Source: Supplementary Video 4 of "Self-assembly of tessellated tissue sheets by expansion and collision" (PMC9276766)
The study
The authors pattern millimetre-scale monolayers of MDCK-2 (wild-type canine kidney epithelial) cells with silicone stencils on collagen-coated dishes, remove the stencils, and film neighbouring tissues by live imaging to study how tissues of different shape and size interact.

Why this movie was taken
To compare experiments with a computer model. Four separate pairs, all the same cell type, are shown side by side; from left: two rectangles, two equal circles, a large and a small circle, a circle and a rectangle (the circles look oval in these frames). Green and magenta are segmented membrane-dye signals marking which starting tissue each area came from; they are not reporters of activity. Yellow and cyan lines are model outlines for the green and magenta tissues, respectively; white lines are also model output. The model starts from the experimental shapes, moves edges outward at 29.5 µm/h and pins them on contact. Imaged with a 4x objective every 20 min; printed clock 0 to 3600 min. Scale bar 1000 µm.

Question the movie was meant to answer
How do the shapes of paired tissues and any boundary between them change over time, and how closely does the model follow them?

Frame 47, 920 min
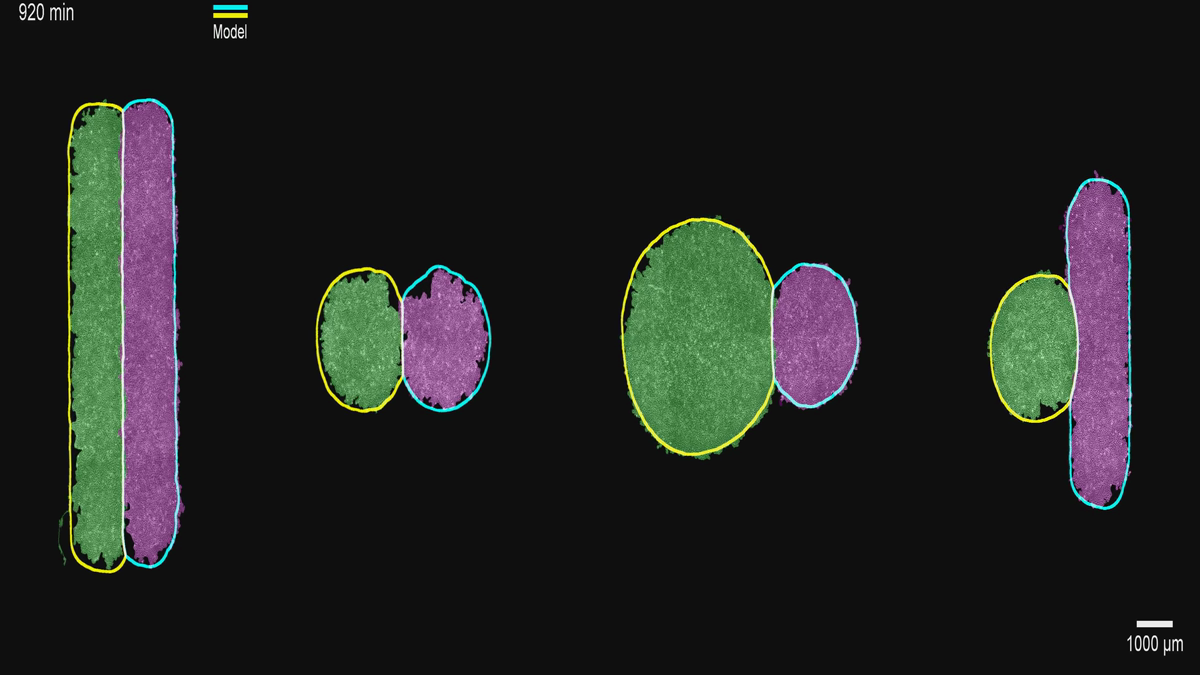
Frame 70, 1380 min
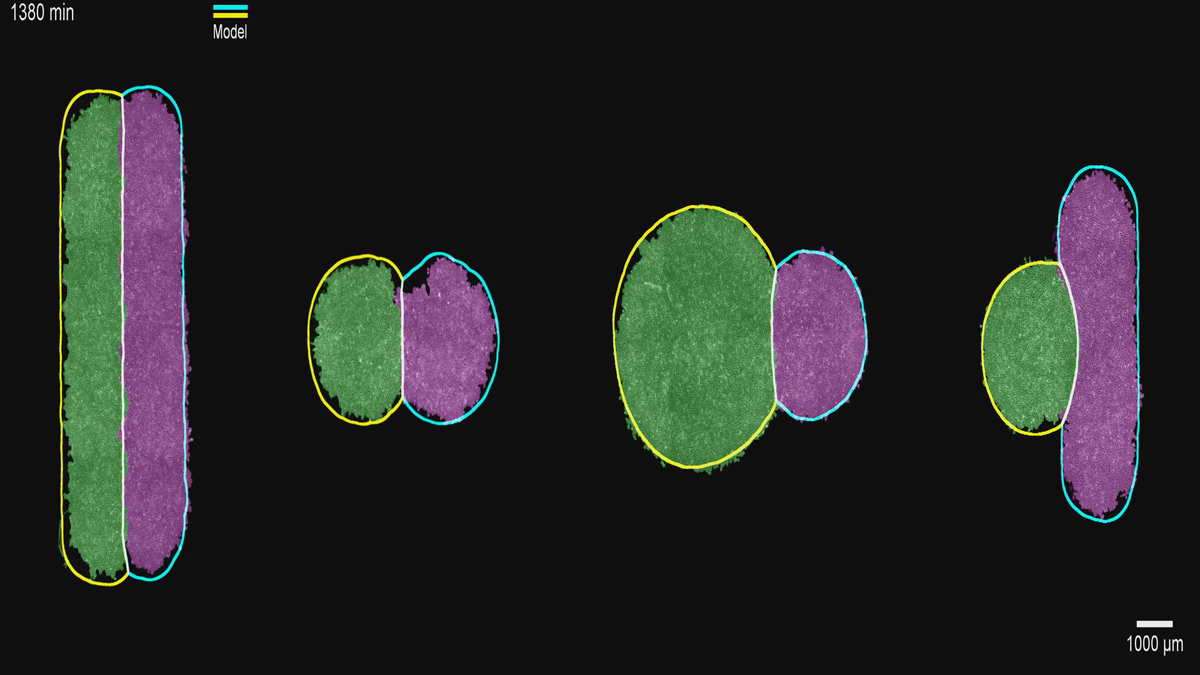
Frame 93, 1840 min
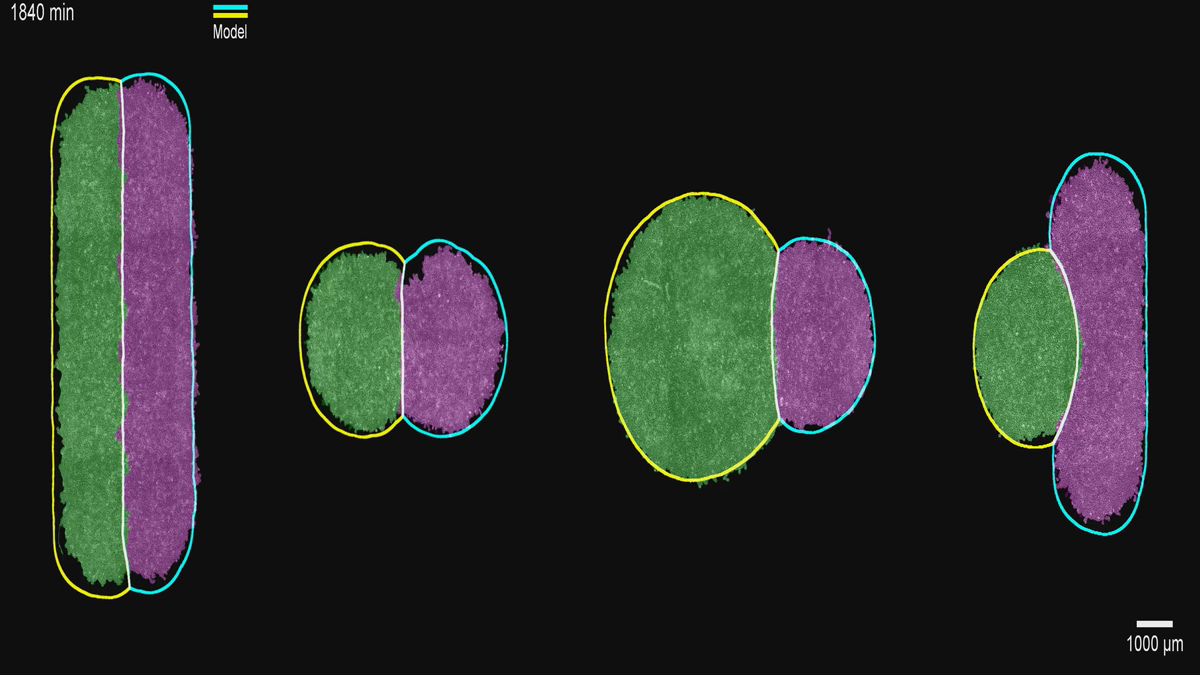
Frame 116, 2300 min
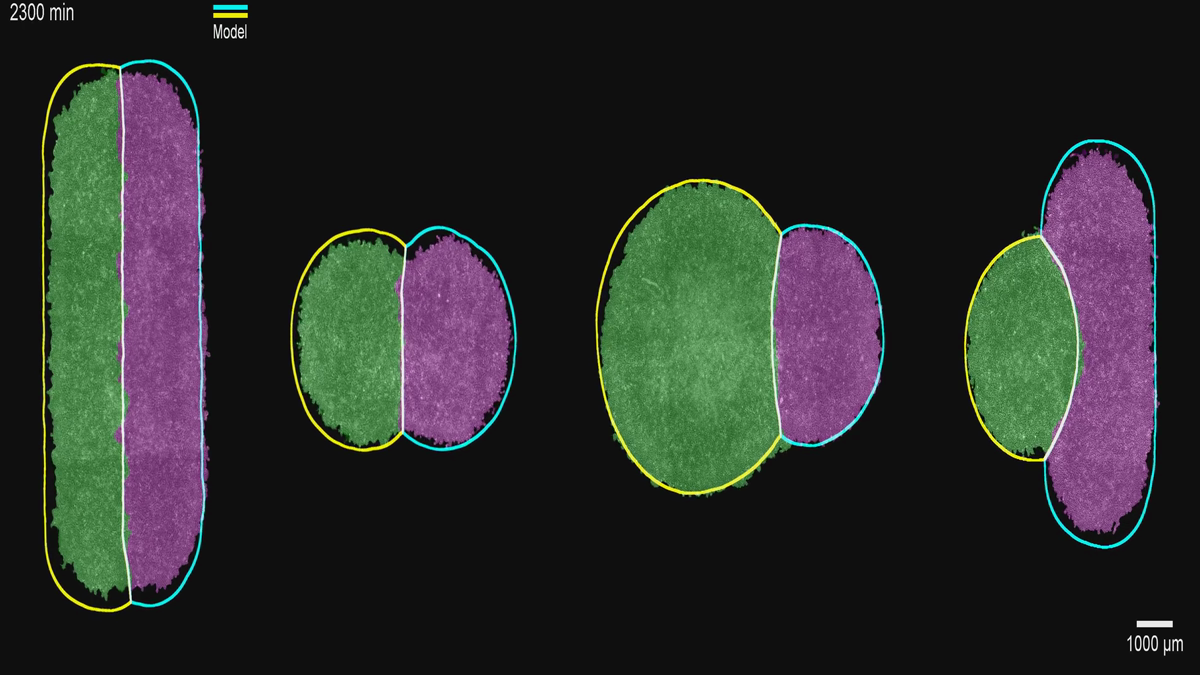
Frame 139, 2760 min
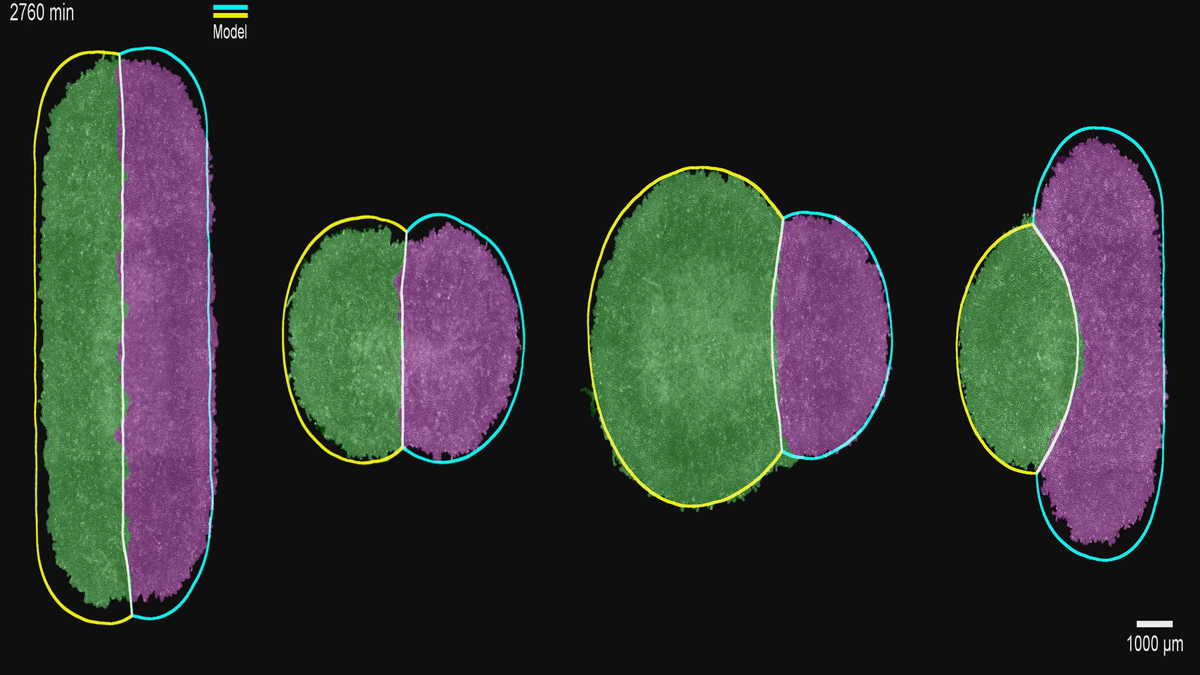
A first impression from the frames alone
A like-for-like boundary moves about 11 h after contact, then stops and does not recoil. The frames show the circle's cells passing the pinned model line from about 1100 min. The tissues touched near 440 min, so the boundary first stood still for roughly 660 min. It then shifts about 150 µm, slows, and holds from about 2500 to 3600 min. Both tissues are the same wild-type cells, so neither contact inhibition nor simple advance-and-pin predicts this. Inference: pressure from cell crowding builds behind the wider circle, displaces the narrower tissue, and fades as densities even out. A slow loss of tension in the rectangle is an alternative. Only one pair is shown.

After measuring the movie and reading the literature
Wider sheet nudges narrower one, then stops
In the one circle-rectangle pair filmed, the wider sheet of cells pushes the border about 170-200 µm into the narrower sheet of the same cells and then nearly stops; the source paper already reports this behaviour for rectangles, and the claimed 11-hour wait is mostly the time the gap took to close.

First, what was not tested. I could not show that cells move with the dye boundary in this pair, because the texture-tracking run failed, and cell density was not counted. The cause below is therefore inferred from the authors' rectangle experiments.

What is seen, in one of one circle-rectangle pairs: the circle's cells push the middle of the contact into the narrower rectangle, and the boundary then nearly stops. Supplementary Video 1 shows the same pair without the model outline. The middle moves about 170 µm, and 200 µm at its centre; most of this falls between 1000 and 2100 min, with at most a few µm after 2660 min. The shift is uneven from row to row. Segmentation threshold matters little, and two of two symmetric pairs in the film end within about 15 µm of where they began.

The 11-hour wait is mostly a reading error. At 440 min the model outlines meet; the rows that later bulge keep black gaps until about 740-900 min, and the white line then hides the first 60 µm. Aligned to each row's own closure, the boundary is flat for about four hours and passes 10% of its shift at about seven. Only two of seven untreated mismatched pairs start this late; the other five reach 10% within 2.3-3.3 h, about what steady motion would give, and the authors' curves show no pause.

The behaviour is ordinary for this study. The paper reports that wider or denser MDCK tissues displace narrower or sparser ones for 15-20 h and then stop; its width-mismatch curves end at about 130-205 µm, and the authors tell reviewers that the boundary stops after roughly 200 µm. In Videos 5 to 7, six of six untreated mismatched fields move 120-330 µm in the expected direction (one width, five density), while one matched field moves 27 µm.

Some measurements go against a simple width rule. The large and small circles differ twofold in width, yet their boundary first moves about 35 µm the wrong way and ends only 25-47 µm toward the smaller circle, 1-2 pixels. So two of three width-mismatched pairs that I measured shift clearly. The circle here is wider but not larger in area than the rectangle. Blebbistatin reduced the movement (38 versus 134 µm in one field each), so passive crowding alone is unlikely.

Verdict: a real shift of about the right size with a mis-timed onset, already reported for rectangles in the source paper, the nearest paper I opened. All that is left is one pair's time course in another geometry.

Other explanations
(1) Timing artefact for the 11 h figure: model contact taken for tissue closure, plus the model line hiding the first 60 µm. About 95% for the delay; it does not explain the shift, seen without the line. (2) Loss of tension or contractility in the rectangle: about 12%, not excluded; blebbistatin shows active force matters, but not on which side. (3) Local shape of the contact (concave magenta edge and gaps that green fills, or a local bulge): about 8%; gaps are closed by about 900 min and nearly all the shift is later, but rows are uneven and there is only one pair. (4) Segmentation or dye artefact: about 3%; thresholds barely matter and 2 of 2 symmetric pairs stay put, but the independent flow check was not obtained. (5) Stage drift: about 2%; neighbouring pairs do not move with it.

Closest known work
PMC9276766 (source, opened; nearest): same cells and movies; same direction, size, duration and stop, shown for rectangle pairs. What is left: only the time course for one circle-rectangle pair. PMC7498264 (opened by passages): same group, single MDCK tissues; larger tissues are denser at any given time and edge speed does not depend on size; no collisions. PMC7757824 (opened by passages): model of wild-type and Ras sheets colliding and one displacing the other; different cell types, so not like-for-like. PMC9964186 (search result only): model of invasion between layers with different mechanics.

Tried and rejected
Texture tracking beside the boundary crashed on a library argument and was not rerun: no flow result is claimed. The first row set (360-460) missed the centre of contact and was replaced. Locating the white model line by brightness was unreliable and not used. A first Video 5 measurement was superseded by a check. The large-small circle pair was tested as a second width mismatch in this movie and does not repeat the effect clearly. A general pause after contact was considered and rejected: 5 of 7 pairs do not need it. Searches on tissue competition and on boundary deformation waves found nothing closer.

